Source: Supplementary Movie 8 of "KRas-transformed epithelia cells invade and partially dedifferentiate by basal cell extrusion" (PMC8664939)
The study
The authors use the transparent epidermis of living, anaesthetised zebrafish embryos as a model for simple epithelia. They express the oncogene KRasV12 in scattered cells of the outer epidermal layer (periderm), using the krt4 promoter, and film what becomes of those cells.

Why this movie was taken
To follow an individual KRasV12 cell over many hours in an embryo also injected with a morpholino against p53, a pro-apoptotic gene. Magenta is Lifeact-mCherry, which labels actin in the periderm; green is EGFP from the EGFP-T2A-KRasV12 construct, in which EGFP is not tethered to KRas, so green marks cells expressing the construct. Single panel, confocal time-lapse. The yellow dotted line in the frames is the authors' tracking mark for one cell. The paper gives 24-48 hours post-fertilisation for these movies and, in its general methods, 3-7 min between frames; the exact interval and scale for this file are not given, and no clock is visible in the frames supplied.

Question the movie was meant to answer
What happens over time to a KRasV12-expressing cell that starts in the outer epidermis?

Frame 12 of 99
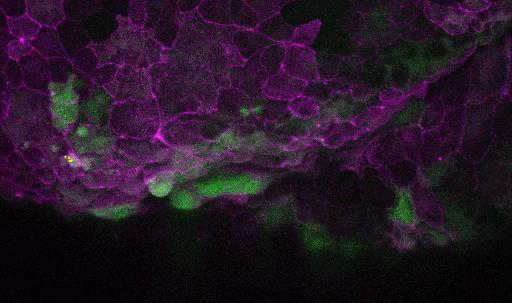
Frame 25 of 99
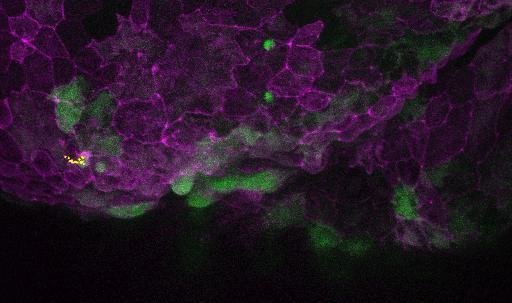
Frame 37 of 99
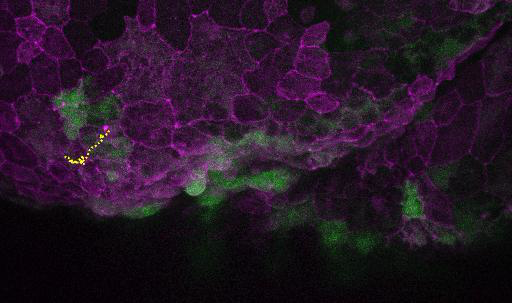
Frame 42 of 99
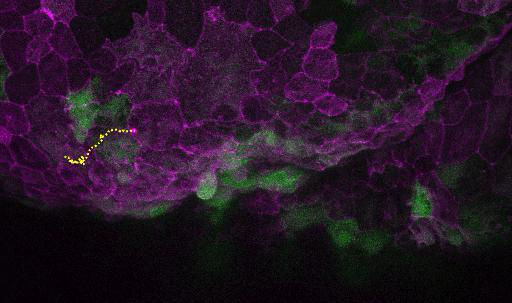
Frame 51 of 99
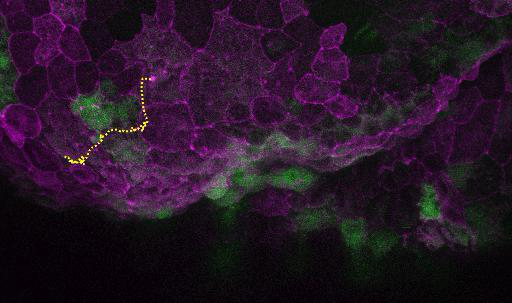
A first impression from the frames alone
The moving body drops EGFP but keeps Lifeact-mCherry as it begins to move. Frames: at 29-31 the travelling body carries EGFP and Lifeact. By 34 only a compact Lifeact spot is clear, while a stationary round EGFP sibling fragment keeps its signal. Knowledge: acid quenches EGFP but largely spares mCherry, and untethered EGFP escapes a ruptured cell. Inference: the switch may mark phagosome acidification in a carrier cell, or loss of cytoplasm from a surviving cell. If acidification, the 'migrating KRasV12 cell' would be cargo, which changes the meaning of the rest of the track.

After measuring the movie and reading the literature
Tracked 'invading' cell abruptly loses its green marker
In one film used to show a cancer-gene-carrying skin cell wandering through a fish, the one tracked object loses its green marker within about 25 minutes as it sets off, about two hours after the cell broke up; whether it then is swallowed remains, a live cell that lost its green, or a different object was not tested.

First, what could not be tested: the film has no leukocyte, nuclear or pH marker and no depth series, so uptake and acidification remain inference. The claim kept concerns one tracked body in one movie.

A KRasV12 cell at the left of the film rounds up and breaks into green and Lifeact-rich pieces at frames 4-10. Its bright core lingers for about two hours, at the inferred 5 min per frame, with a round green sibling nearby. It then sets off. With the overlay masked, green excess falls from +76 at frame 29 through +56 and +40 to +7 at frame 33 and 0 at frame 34, while Lifeact stays between +51 and +78. The sibling declines only from 70 to 60; the lobed green cell and frame mean are flat. The drop is real, local and green-selective; bleaching or rescaling cannot give it.

Several measurements cut against a single body simply changing colour. At frame 33 the Lifeact spot is about 8 pixels from a dim green residue that has not moved, so the two labels may have parted, or the green piece left focus. A second roaming green body also vanishes over frames 30-32, with no Lifeact spot noted. A weak later green signal cannot be excluded beside the overlay.

At frames 61-71 the followed spot lies at the edge of a wider, faint magenta moving body. That fits cargo in a carrier and equally a live cell with actin at its rear.

None of five other movies repeats the exact event. One, Movie 7, shows green fragments of a dying cell disappearing over about 100 minutes while red bodies remain; the authors ascribe this to engulfment and low pH. Three (Movies 4, 9, 10) show cells keeping EGFP for many hours. The authors attribute green loss in Movie 8 to severing of the apex. The timing is awkward for that: blebbing ends about two hours before the loss, and this EGFP is untethered. Their zoomed panel ends at 2:30 with green present; the 2:50 overview shows none at the track end.

I put engulfed cargo at about 0.4, separation or focus at 0.3, and a live cell that lost cytoplasm at 0.25.

Novelty is low. The paper mentions green loss here and its reviewers asked whether the body was debris in a macrophage. Engulfment of Ras-transformed zebrafish skin cells and EGFP quenching with mCherry persistence are known. What is added is the time course in one body. A leukocyte reporter with a nuclear marker and z-stacks would decide it.

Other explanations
1) Local focus loss, or separation/identity swap, with a Lifeact spot followed after the green body is left behind. About 0.3. For: 8 px separation with stationary green residue at f33; another Lifeact spot appears at f33; the second roaming green body also vanishes. Against: Lifeact patch and green body travel together at f29-32, the spot's step at f32-33 (about 8 px) matches the body's earlier speed, and nearby green objects stay visible. Test needed: z-stack; not available.
2) A live basally extruded cell that lost cytoplasm (the authors' view), with Lifeact gathered at its rear. About 0.25. For: diffuse body with a polar spot at f61-71; the text states green loss before migration for this movie. Against: pinching would be expected at f4-10, yet green stays about 2 h longer; EGFP here is not membrane-tethered, so stripping the apex should not remove nearly all of it. Test needed: nuclear marker; not available.
3) Slow leak from a ruptured cell as sole cause: under 0.05; loss too abrupt.
4) Bleaching, compression, overlay or contrast artefact: under 0.03.

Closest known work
Nearest: PMC8664939 (opened; source): states green loss in Movie 8 and EGFP quenching of engulfed fragments in Movie 7; its Peer Review File already raises the fragment-in-a-macrophage reading for this cell. What is left as new is only the measured time course in one body. PMC3001901 (opened, passages): zebrafish neutrophils and macrophages engulf fragments or whole HRasV12 cells in larval skin, mCherry-positive debris inside leukocytes; differs in oncogene and cell type, and the passages read show no EGFP-versus-mCherry switch. PMC11024195 (opened, passages; epHero): eGFP quenches and mCherry persists in efferocytosed cargo; same principle, different cells. PMC4221567 and PMC4553390 (search abstracts only): HRasV12 epidermal cells with leukocyte infiltration; microglia engulfing dying neurons.

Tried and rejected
Automatic green-blob search around the track was swamped by overlay dots; absence of a green body after f34 rests on masked apertures and images. Residual EGFP in the diffuse body at f64-69 could not be separated from host-cell background. Residual-site readings after f34 are within overlay contamination. Bleaching and global focus or contrast change rejected. Movie 7 fragment area is a region total, not tracked fragments. No marker, pH or depth test could be run on the supplied file.

